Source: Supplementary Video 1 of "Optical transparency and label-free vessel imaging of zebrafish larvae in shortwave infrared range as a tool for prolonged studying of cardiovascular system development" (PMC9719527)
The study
The authors film wild-type (AB) zebrafish larvae, anaesthetised with tricaine, by transmitted bright-field microscopy in visible/near-infrared (400-1000 nm) and shortwave infrared (SWIR, 900-1700 nm) light. They compare tissue transmission, vessel maps, heart rate and blood flow velocity.

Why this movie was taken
It illustrates the blood flow velocity analysis on a SWIR recording. No dye or fluorescent marker is used. Left, top to bottom: raw SWIR image, computed blood flow image, computed vessel image (scale bars 100 µm); the box marks the analysed region. Red is the artery and blue the vein (in the paper, aorta dorsalis and vena cardinalis). Right: straightened vessel strips (100 µm scale), velocity plot (apparently µm/s against seconds), and arterial and venous vessel maps, apparently position against time; dashed vertical lines mark the current time. The printed clock runs 0 to 2.1 s over 211 frames (10 ms per frame, although the text states 50 Hz). Age is uncertain: the text mentions 10 dpf for 'the Supplementary Video' without a number.

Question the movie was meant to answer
Can blood movement be followed in the artery and vein in SWIR, and how does velocity in each behave over time?

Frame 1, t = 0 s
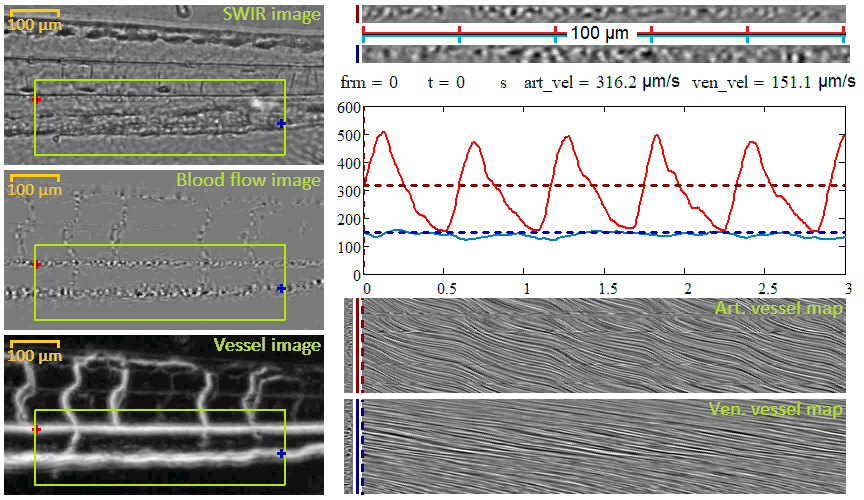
This is the trunk circulation of a zebrafish larva. A two-chambered heart pumps blood through the bulbus, ventral aorta and branchial arches (fish route: PMC8596013) into the dorsal aorta, which carries it tailward beneath the notochord. Part of it passes through intersegmental vessels between the muscle blocks, and the cardinal vein below returns blood toward the heart. The vessel image shows this layout: two parallel trunk vessels, with thin intersegmental branches reaching a dorsal connecting vessel. In zebrafish trunks about half of these branches carry arterial blood up and half drain it down to the vein (PMC6737902); here at least one continues past the aorta to the vein. Without dye, the moving blood cells, mostly nucleated erythrocytes, probably supply the contrast by refracting and scattering light. The experiment asks whether their movement reveals how each vessel transmits the heartbeat.

At time zero the aortic blood is accelerating, apparently early in a systolic pulse: it moves at 316 µm/s, on the upstroke toward about 500. Venous blood moves at 151 µm/s. The precomputed traces already show aortic peaks about 0.57 s apart, or roughly 105 beats per minute, slow for a larva and possibly reflecting tricaine or temperature. Aortic flow falls to about 155 µm/s between beats but never stops, probably sustained by elastic recoil of the bulbus and arterial walls. The wavy aortic tracks and nearly straight venous tracks agree: little of the pulse shows in the vein.

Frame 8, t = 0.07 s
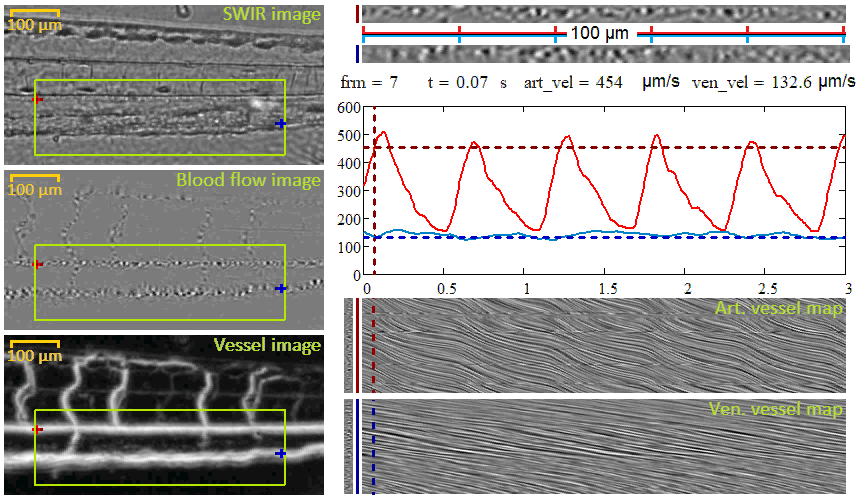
Aortic blood is still on its systolic upstroke, probably driven by ventricular ejection: it accelerates steadily from 316 to 454 µm/s in 70 ms, about 2 mm/s², and has not yet reached its peak. In vessels this narrow, viscosity dominates over inertia, so velocity should follow the driving pressure almost instantly. The climb therefore probably reports a rising pressure gradient as the ventricle empties through the elastic bulbus arteriosus. At these speeds, aortic cells advance roughly 27 µm, venous cells only about 10 µm.

The cells also reveal which side branches feed and which drain the muscle. Taken in the direction of aortic flow, the first, third and fifth main intersegmental vessels carry blood up, away from the aorta (about 100–250 µm/s). The second and fourth carry it down (about 140–180 µm/s), and in the second the downward flow continues past the aorta to the vein. These are arterial and venous intersegmental vessels, alternating here.

Venous blood in the trunk slows slightly but continuously, from 151 to 133 µm/s. Delayed transmission through the small vessels or cyclic filling pressure at the atrium could explain it, but the change is small and velocity-estimation error remains possible.

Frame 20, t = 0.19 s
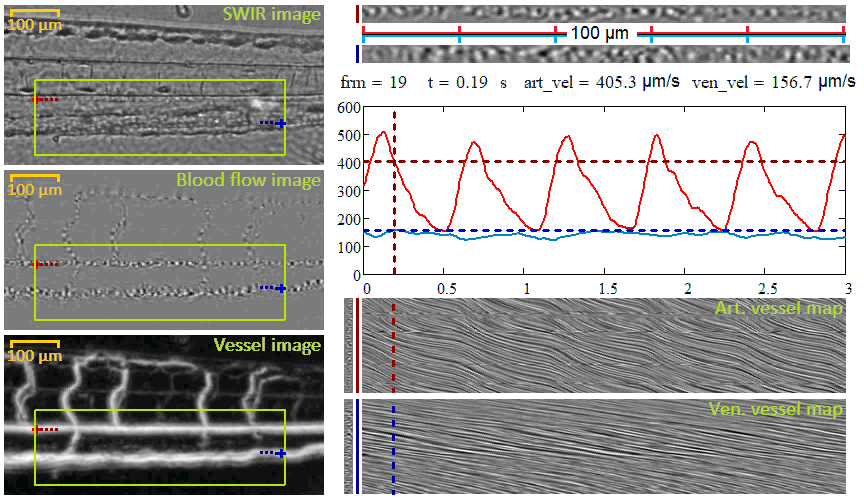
Aortic flow passes its systolic peak here and begins to run down. Acceleration fades before the turn: blood climbs from 454 to 489 µm/s in 20 ms, creeps to 510 µm/s at 0.13 s, then slows to 405 µm/s by 0.19 s. Ventricular outflow is probably waning, so the driving pressure gradient falls. The arteries and bulbus may now be releasing stored blood, which would keep the aorta moving forward, but the heart and outflow valve are out of view, so the end of ejection cannot be timed.

The pulse also crosses the small vessels. Blood in an arterial intersegmental vessel speeds up from about 250 to just over 300 µm/s. In the two venous ones it rises more, roughly from 180 to 360 µm/s in one and from 135 to 210 in the other, so the microvessels slow and delay the beat without erasing it.

Venous blood in the trunk reverses its earlier slowing and rises smoothly from 133 to 157 µm/s, still speeding up while the aorta slows. A delayed pulse arriving through the intersegmental vessels and the tail bed would fit, as would changing suction or back-pressure at the atrium.

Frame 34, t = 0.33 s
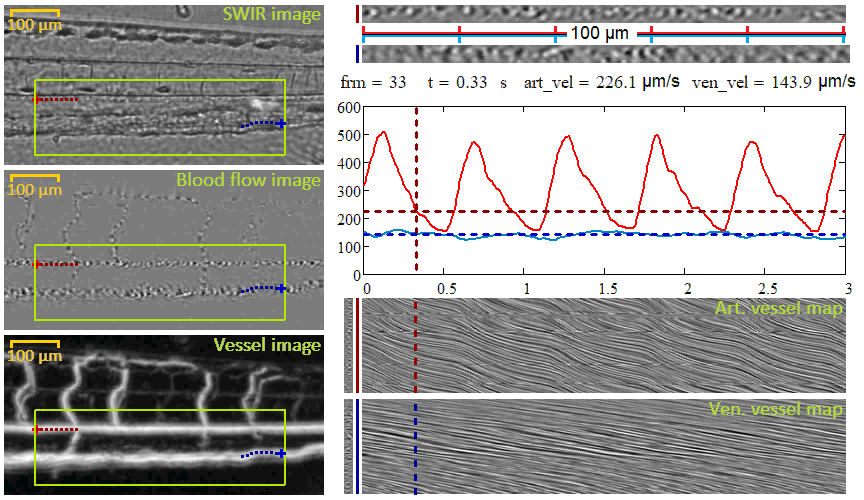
The aorta is in the run-down phase of the beat: blood slows from 405 to 226 µm/s in 0.14 s yet keeps moving forward, so falling pressure still exceeds downstream resistance. This decline, about 1.3 mm/s², is gentler than the upstroke. If stretched arterial walls were simply draining through a fixed resistance, the fall should be steepest first and then ease. Instead it stays nearly linear, with slight easings at about 0.21 s and 0.26–0.28 s, each followed by steepening. Late emptying of the bulbus or a pressure wave reflected from the tail vessels could support the flow in mid-decline. However, the second easing is clear only in the upstream half of the analysed stretch, whereas a change in driving pressure should appear along all of it, so error in following individual cells is also likely.

Venous blood crests at 158 µm/s near 0.22 s, about 90 ms after the aortic peak, then slips to 144. That order suits a delayed, damped pulse, but one small crest cannot prove it. The aorta's speed advantage shrinks from 2.6-fold to 1.6-fold, almost entirely because the aorta slows.

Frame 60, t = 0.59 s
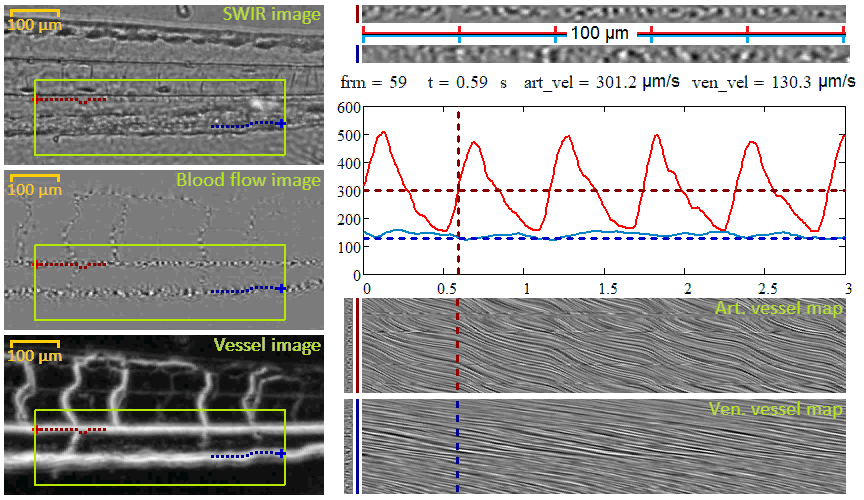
The circulation passes through its end-diastolic minimum and a new beat begins. Aortic blood first pauses in its decline, at 206–213 µm/s from 0.35 to 0.38 s, then slows faster again, at about 0.9 mm/s² near 0.41 s, before easing to 160 µm/s by 0.46 s and levelling near 155 at 0.50 s. The pause appears in both halves of the analysed stretch, so the driving gradient was probably held up briefly. Over the whole run-down the decline does ease, as expected if stretched arteries and bulbus drain through downstream resistance. At the minimum the aorta barely outpaces the vein, at 140 µm/s, and blood in the intersegmental vessels is near its slowest too.

Acceleration then returns abruptly: aortic blood reaches 198 µm/s at 0.55 s and 301 µm/s at 0.59 s, the last stretch at about 2.6 mm/s². Renewed ventricular ejection probably drives this, steepening the pressure gradient much faster than the arteries can drain it.

Venous blood holds at 140–148 µm/s through the aortic trough, then drops to 130 during the upstroke. This second dip in the same phase modestly strengthens the case for a heartbeat signal in the vein, perhaps through atrial back-pressure, though two beats cannot settle it.

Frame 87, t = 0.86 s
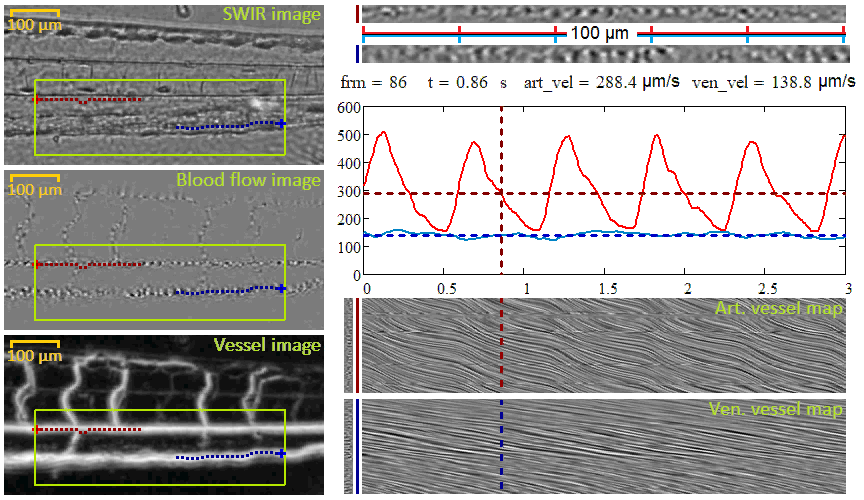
The second heartbeat passes through the aorta: systolic acceleration fades and the flow begins its diastolic run-down. Aortic blood climbs from 301 to 412 µm/s by 0.64 s, crests near 473 µm/s around 0.69 s, then falls to 288. The slightly lower peak than the first beat (510) suggests modest variation in ejection, filling or tracking. The decline slackens partway: about 2.3 mm/s² from 0.72 to 0.77 s, then only about 0.5. The early drop probably follows waning ejection, and the slower stretch some support from the elastic bulbus and arteries or a returning wave. This bend comes about 80–90 ms after the peak, where the first beat eased only slightly, and different parts of the aortic stretch do not bend together, so its cause and exact timing are uncertain.

The pulse again reaches the venous intersegmental vessel that drains past the aorta, whose blood roughly doubles in speed. In the trunk vein, blood bottoms near 123 µm/s at 0.64 s, before the aortic peak, then recovers to about 139. The trough repeats the first beat's timing, but the crest does not, since recovery outlasts the earlier lag of about 90 ms. A cardiac influence remains plausible; a simple delayed arterial pulse is less convincing.

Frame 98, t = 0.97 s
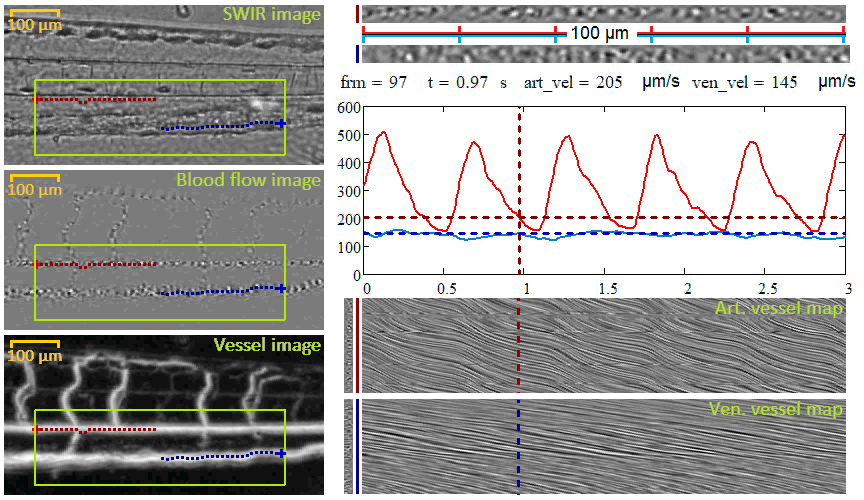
The aorta settles into late diastole of the second beat, its flow running down from 288 to 205 µm/s, probably on stored pressure in the bulbus and arterial walls. The decline is not smooth: blood decelerates at about 1.3 mm/s² until 0.88 s, then at only about 0.5 mm/s² from 0.90 s. The slower phase beginning at 0.77 s was therefore a temporary shoulder rather than the start of simple passive drainage. The new easing comes near 220–230 µm/s, 0.22–0.26 s after the peak, close in timing to the pause in the first beat (0.21–0.25 s, about 210 µm/s). That pause was followed by steepening, so this one need not mark a switch to slow drainage either.

Venous blood rises slightly, from 139 to 145 µm/s, and levels by 0.95 s while the aorta is still slowing. This crest lags the aortic peak by about 0.27 s, against 0.09 s in the first beat, further weakening a fixed-delay arterial pulse; changing atrial back-pressure or slower drift remain possible.

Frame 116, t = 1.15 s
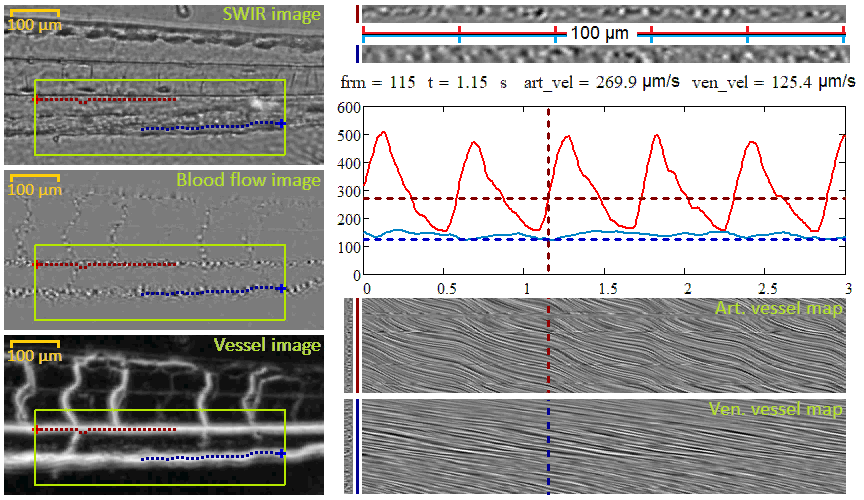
The circulation completes its second diastole and starts a third beat. Aortic blood steepens its slowing once more near 0.99 s, at about 0.9 mm/s², then eases from 205 to 158 µm/s overall by 1.06 s and holds there until about 1.09 s. It then accelerates to 190 µm/s at 1.12 s and 270 at 1.15 s. The last stretch, about 2.6 mm/s², matches the previous upstroke. The floor also nearly matches the last trough (155 µm/s) and comes about 0.57 s later. Regular ventricular ejection probably interrupts arterial drainage at a similar residual pressure each cycle, so aortic blood never stalls.

Venous blood slows from 145 to 126 µm/s by 1.09 s, then stays near that level as the aorta accelerates. Its third dip near a new beat strengthens the link to the heart cycle, but this time nearly all the slowing precedes the aortic upstroke, unlike the previous dip. Ventricular ejection therefore cannot easily explain it. Atrial contraction, which precedes ventricular contraction, could raise back-pressure at this stage, as could falling arterial drive arriving late; the atrium is out of view.

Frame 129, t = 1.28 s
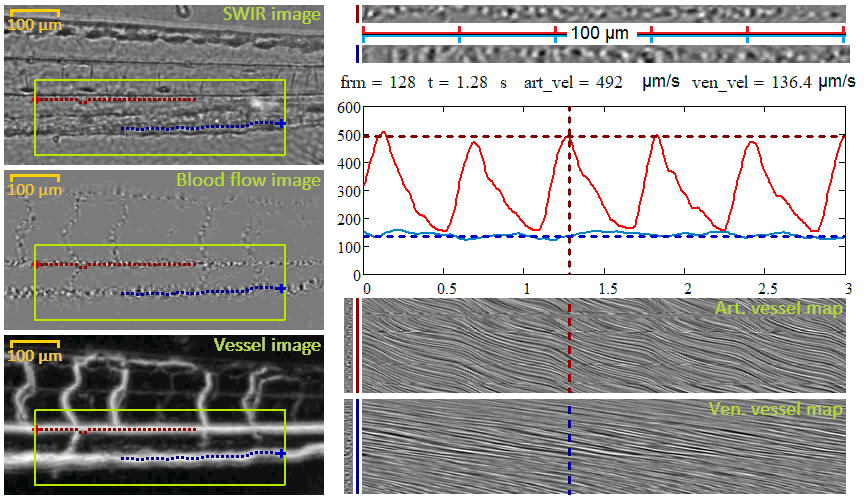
The third ventricular beat now drives the aorta to its systolic crest. Aortic blood speeds up from 270 to 383 µm/s by 1.19 s, at about 2.8 mm/s². Acceleration then fades, with blood reaching 445 µm/s at 1.22 s, 489 at 1.26 s and 492 at 1.28 s. The driving pressure gradient has probably stopped growing as ejection wanes. This crest falls between the first two (510 and 475 µm/s), so peak output varies from beat to beat without a steady decline. It follows the second crest by about 0.59 s, and the rise from the trough again takes roughly 0.19 s, suggesting a stable ejection rhythm.

Venous blood bottoms near 123 µm/s at 1.17–1.19 s, then recovers to 136 while the aorta is still accelerating. Recovery before the aortic peak, as in the second beat, again argues against a simple delayed arterial pulse. Atrial relaxation during ventricular ejection could lower back-pressure and draw venous blood forward, but the heart is out of view.

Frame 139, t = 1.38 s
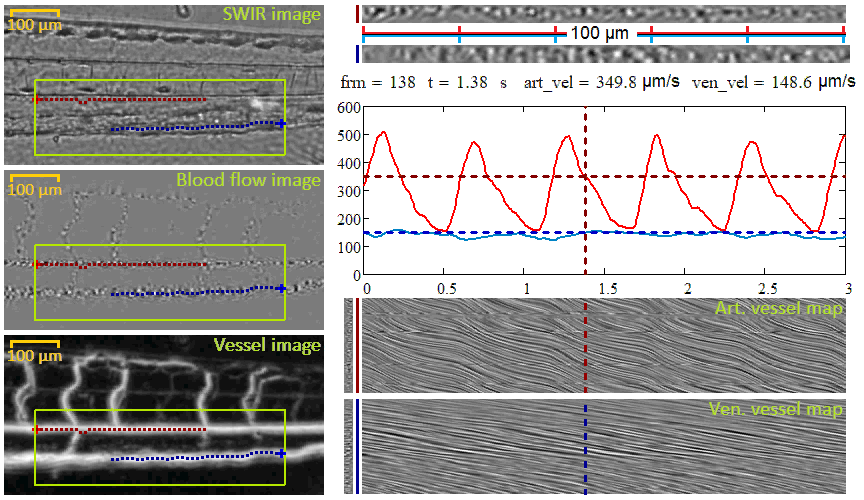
The third beat passes from its systolic crest into early run-down. Aortic blood slows from 492 to 465 µm/s by 1.30 s, then loses speed faster, at about 1.8 mm/s², to reach 373 by 1.35 s. Braking then eases sharply: blood falls only from 360 to 350 µm/s between 1.36 and 1.38 s. The steep fall probably reflects waning ejection, and the easing a brief support from the emptying bulbus or a returning pressure wave. The bend comes 80–100 ms after the crest, near the second beat's timing and speed, which would suit a fixed-delay reflection. But the first beat eased only slightly at that delay, and here too the easing does not come at the same moment along the aortic stretch, so local error in following cells may shape it.

Venous blood keeps accelerating, from 136 to 149 µm/s, as the aorta loses nearly 30% of its speed. All three beats show venous recovery continuing past the aortic peak. This fits lower back-pressure during atrial filling, but also delayed arterial drive through the small vessels, whose own pulse is visible in each beat.

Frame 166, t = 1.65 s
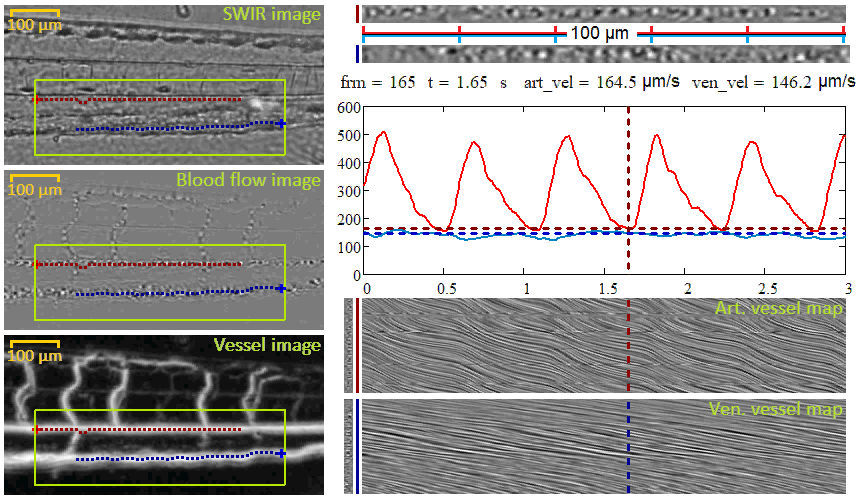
The third beat drains to its end-diastolic floor. Past the shoulder, aortic deceleration rises again from about 0.7 to 1.1 mm/s², taking blood from 350 to 220 µm/s by 1.52 s. It then dies away: 190 at 1.56 s, 173 at 1.60 s and 165 at 1.65 s. The drops shrink by roughly half every 45 ms, much as an elastic reservoir would empty through a fixed resistance. Yet flow settles near 160 µm/s rather than heading toward zero, so one fast-draining reservoir is not enough. Probably a slower store, such as the bulbus or larger upstream arteries, holds up a residual gradient. The floor is close to the earlier 155 and 158 µm/s.

Venous blood stays at 149–153 µm/s until 1.60 s while the aorta loses half its speed, then eases to 146. At comparable phase in the last beat it had slowed to about 126 µm/s, which weakens my atrial-contraction explanation; a drift slower than the heartbeat probably contributes.

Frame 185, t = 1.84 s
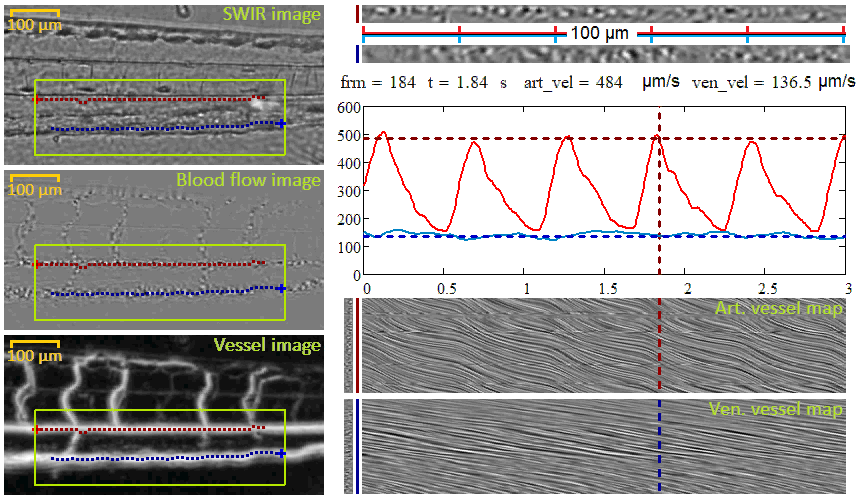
The fourth ventricular beat lifts the aorta from its diastolic floor through its systolic crest. Aortic blood holds at 165–167 µm/s until 1.68 s, then reaches 220 at 1.71 s, 303 at 1.74 s and 485 at 1.81 s. It crests near 500 µm/s around 1.83 s and is 484 by 1.84 s. Acceleration stays near 2.4–2.8 mm/s² almost to the top, so this crest is sharper than the third, and the rise takes about 0.15 s rather than 0.19 s. Upstrokes still pass 300 µm/s every 0.57–0.58 s, so the rhythm is steady. The faster rise probably reflects brisker ejection, though smoothing in the velocity estimate could shift the crest.

Venous blood slows from 146 to 136 µm/s, mostly during the upstroke, and is still slowing at the aortic crest. In the first three beats it was already recovering by then, which weakens my proposed atrial-filling effect. Slowing accompanies three of four upstrokes, so a weak heartbeat influence on slower venous drift remains plausible.

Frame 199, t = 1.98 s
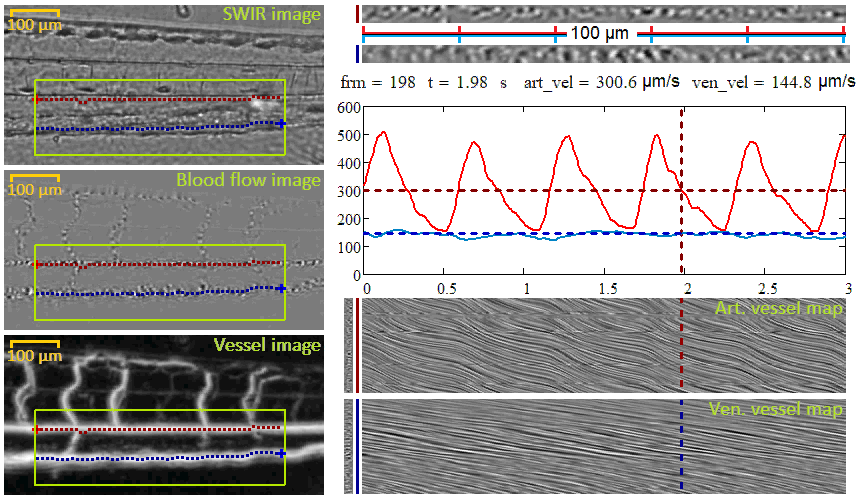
The fourth beat passes from systole into diastolic run-down, and something probably props up the aortic flow briefly on the way. Aortic blood slows from 484 to 383 µm/s by 1.89 s, at about 2 mm/s², probably as ejection wanes. It then almost stops slowing, at 364–368 µm/s between 1.91 and 1.93 s, before falling again at about 1.4 mm/s² to 301. Passive drainage through a fixed resistance would not pause like this. The pause shows in both halves of the analysed stretch, unlike the shoulders of the second and third beats, so the driving gradient was probably held up for a moment. It comes 80–100 ms after the crest, the same delay as those shoulders. Recoil of the bulbus after outflow valve closure or a returning pressure wave would fit; neither is visible.

Venous blood bottoms near 135 µm/s at about 1.88 s, after the aortic crest, then recovers to 145. The last three troughs are about 0.54 and 0.70 s apart while aortic upstrokes stay regular, so the venous rhythm is not tightly locked to the beat.

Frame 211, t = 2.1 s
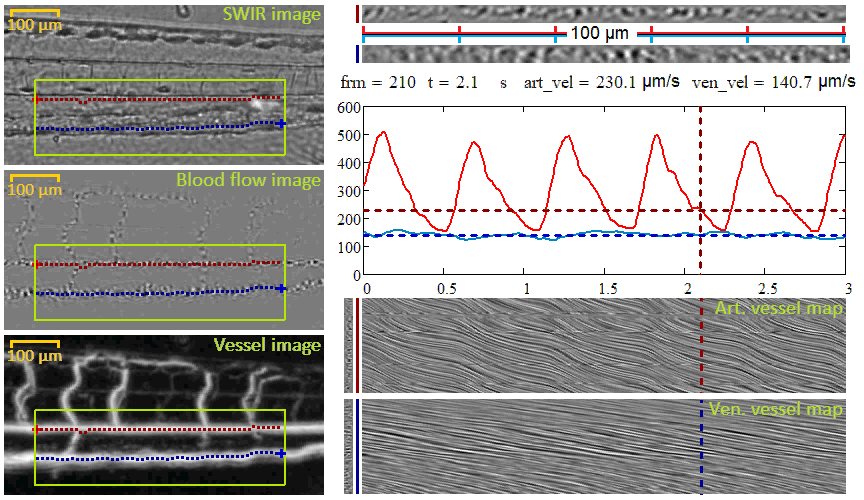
The fourth beat is in mid-diastole, and a second pause interrupts the aorta's drainage. Aortic blood slows from 301 to 241 µm/s by 2.04 s, reaching about 1.4 mm/s², then holds at 235–239 until 2.09 s before slipping to 230. The slight rise within the pause is too small to count as re-acceleration. It comes roughly 0.22–0.26 s after the crest, much like the pause in the first beat (0.21–0.25 s, near 210 µm/s) and the gentler easing in the second, and both halves of the analysed stretch show it. The third beat had no clear counterpart. The driving gradient is therefore probably held up again in some beats, perhaps by a reflected wave or bulbus recoil, and arterial run-down is not one simple passive drainage.

Venous blood eases only from 146 to about 140 µm/s. Across the recording, aortic blood ranges from about 155 to 510 µm/s and venous blood from 122 to 158. SWIR thus resolves strongly pulsatile arterial delivery and nearly steady venous return. The pulse is still plain in the venous intersegmental vessels that feed the vein, so much of the smoothing must happen where their flows and the tail's return merge, with any cardiac signal left in the trunk vein weak and inconsistent.

